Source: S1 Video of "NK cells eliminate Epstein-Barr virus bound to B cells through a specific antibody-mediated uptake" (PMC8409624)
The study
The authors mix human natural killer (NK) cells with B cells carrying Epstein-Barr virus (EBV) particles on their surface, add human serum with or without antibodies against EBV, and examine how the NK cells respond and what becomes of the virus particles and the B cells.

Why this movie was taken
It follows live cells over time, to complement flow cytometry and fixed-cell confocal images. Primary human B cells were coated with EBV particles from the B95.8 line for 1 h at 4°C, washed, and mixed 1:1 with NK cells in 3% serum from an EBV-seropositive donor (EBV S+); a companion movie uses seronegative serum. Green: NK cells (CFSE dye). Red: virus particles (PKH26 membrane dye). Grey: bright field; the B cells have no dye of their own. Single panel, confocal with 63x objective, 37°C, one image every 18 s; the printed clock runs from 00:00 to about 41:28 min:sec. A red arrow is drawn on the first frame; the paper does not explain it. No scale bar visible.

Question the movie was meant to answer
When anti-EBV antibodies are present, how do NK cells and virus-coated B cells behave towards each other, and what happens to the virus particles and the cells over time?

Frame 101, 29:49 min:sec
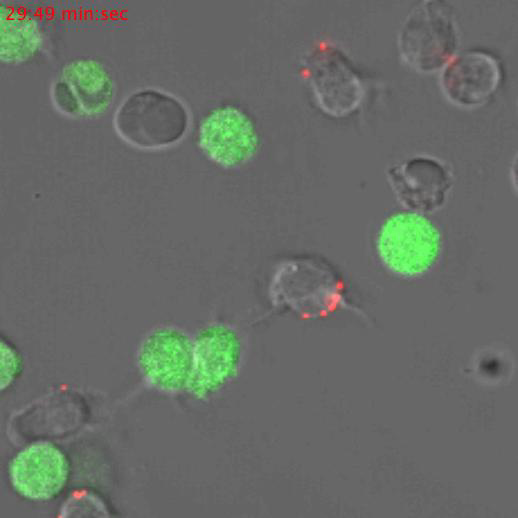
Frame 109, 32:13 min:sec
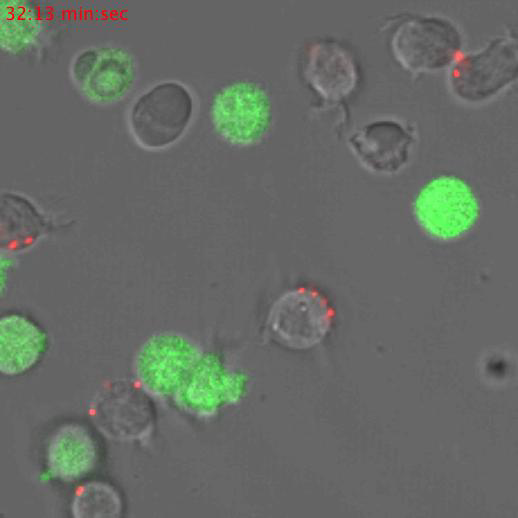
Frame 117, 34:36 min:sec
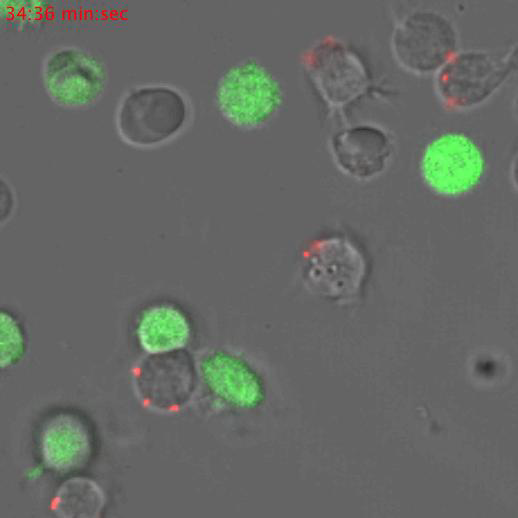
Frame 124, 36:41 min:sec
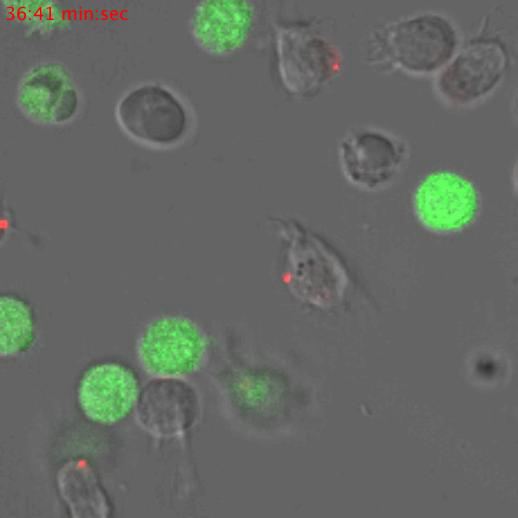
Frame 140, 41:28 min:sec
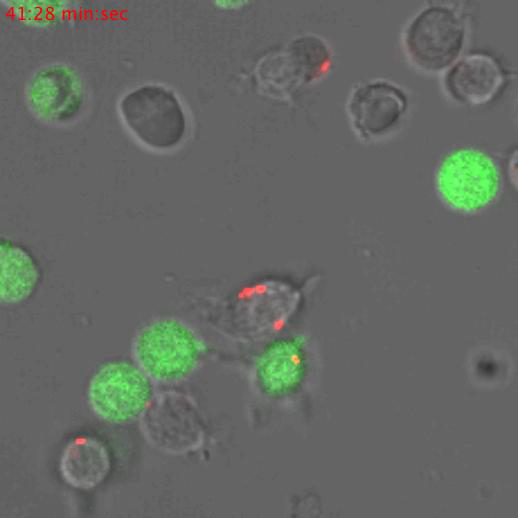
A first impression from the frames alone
Virus travels with an NK cell that has no B cell overlapping it. Seen: one or two PKH26 spots stay within the CFSE outline of this NK cell from 38:46 to 41:28 while it changes shape and shifts. A B cell arrives only at the end. Spots that follow the cell are hard to explain as chance overlap, so they are attached to it or inside it. Inference: CD16 pulled IgG-coated particles off CD21 on a B cell. The particles stay compact, so this looks more like transfer of particles or patches than diffuse dye exchange. It is essentially one NK cell, and a single plane cannot separate surface from interior.

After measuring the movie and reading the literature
Killer cell carries away virus from B cell
With anti-EBV antibodies present, one natural killer cell ends the movie with one or two bright virus-dye spots on or in it while no B cell overlaps it, which fits the antibody-driven virus uptake the source paper already reports.

First, what could not be tested. One focal plane and a lipid dye cannot show whether the spot is virus, or inside the cell, and there is no second seropositive movie. One test also went against the first reader's reason and mine: when red positions are shifted across the NK outlines, runs as long as the observed one are common (8 frames against a median of 9-10, p about 0.63). Persistent overlap alone therefore does not exclude a B cell in projection. Raw counts do not either.

What is seen is clear. In 10 of 10 last frames a compact red spot, sometimes two, lies within the green outline of one NK cell, 1 of about 6-8 in view. It is equally plain in the red channel alone, and bright field shows no B cell overlapping it in 131-137. That bright-field absence carries the argument. The spot is not fixed: it shifts some 20 pixels relative to the cell centre.

Frame 131 is when the cell returns to focus; faint red is already present in 121-126. Where the spot came from is open. The NK cell that first held the B cell had a compact spot at its far pole in 59-62, then pressed against another NK cell of similar brightness, with the spot mostly unseen. A later catch from the wedged B cell beside it in 110-120 is equally possible.

The control movie has no run longer than one frame once the clock is masked, but far fewer red spots come near NK cells there (4-25 against 98), so it is weak support.

Transfer of particles or patches to this NK cell remains the likeliest reading, about 85%, and the paper's population data carry most of that weight: red dye per NK cell, gp350 and viral DNA in NK cells, internalisation, CD21 with CD19 and CD20, and an IgG requirement for removal from B cells. CD16 pulling virus off CD21 is untested in this movie, and the paper's data favour CD21 moving with it.

The paper cites this movie for acquisition events, a review treats the result as Fc-receptor trogocytosis, and similar puncta were filmed in macrophages. The only leftover, possible movement to the far pole during contact, rests on one cell with a tracking gap and a nearby second B cell. The finding is real but ordinary.

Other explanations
1. Chance overlap with debris or thin B-cell membrane above or below: about 8%. For: single plane; overlap count and run length no greater than with shifted positions. Against: sharp spot in focus with the cell, no B cell body there in bright field in 131-137.
2. Free PKH26, dye aggregates or B-cell-independent sticking to the NK cell: about 7%. For: a lipid dye does not prove virus. Against: compact spots; the paper finds gp350 and EBNA1 DNA in NK cells with S+.
Source of the spot, undecided: early capture (about 43-62) and carriage, or capture from the wedged B cell in about 110-120. The two NK cells press together in 78-110, CFSE does not separate them, and the spot is not seen in the frames sampled between 81 and 109 nor in 110-120. The far-pole spot may come from the lower-right B cell, whose processes reach towards it in 57-59.

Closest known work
Nearest: PMC8409624 (the source, opened): same movie, same conclusion. Left over: timing and position of one spot on one cell.
PMC9326535 (opened): review describing this same EBV/NK result as Fc-receptor trogocytosis.
PMC3022012 (opened): live imaging of macrophages taking rituximab from B cells as submicron puncta that then move inside; same kind of event, different cell and cargo.
PMC9145773 (opened): NK cells gain CCR5/CXCR4 by trogocytosis; receptors, not virions.
PMC10427869, PMC8231098: seen in search only.

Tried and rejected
My first version said persistence separates this from chance overlap; the run-length test against shifted positions does not support that (8 frames against median 9-10, p about 0.63), and the claim is withdrawn. Raw overlap count: below the shifted null. CFSE brightness to identify the two NK cells through 78-110: too similar, and several hand-placed points missed the cells. Continuous tracking from 43 to 131: gaps. S2 hits inside NK outlines at threshold 25: all at the clock text.

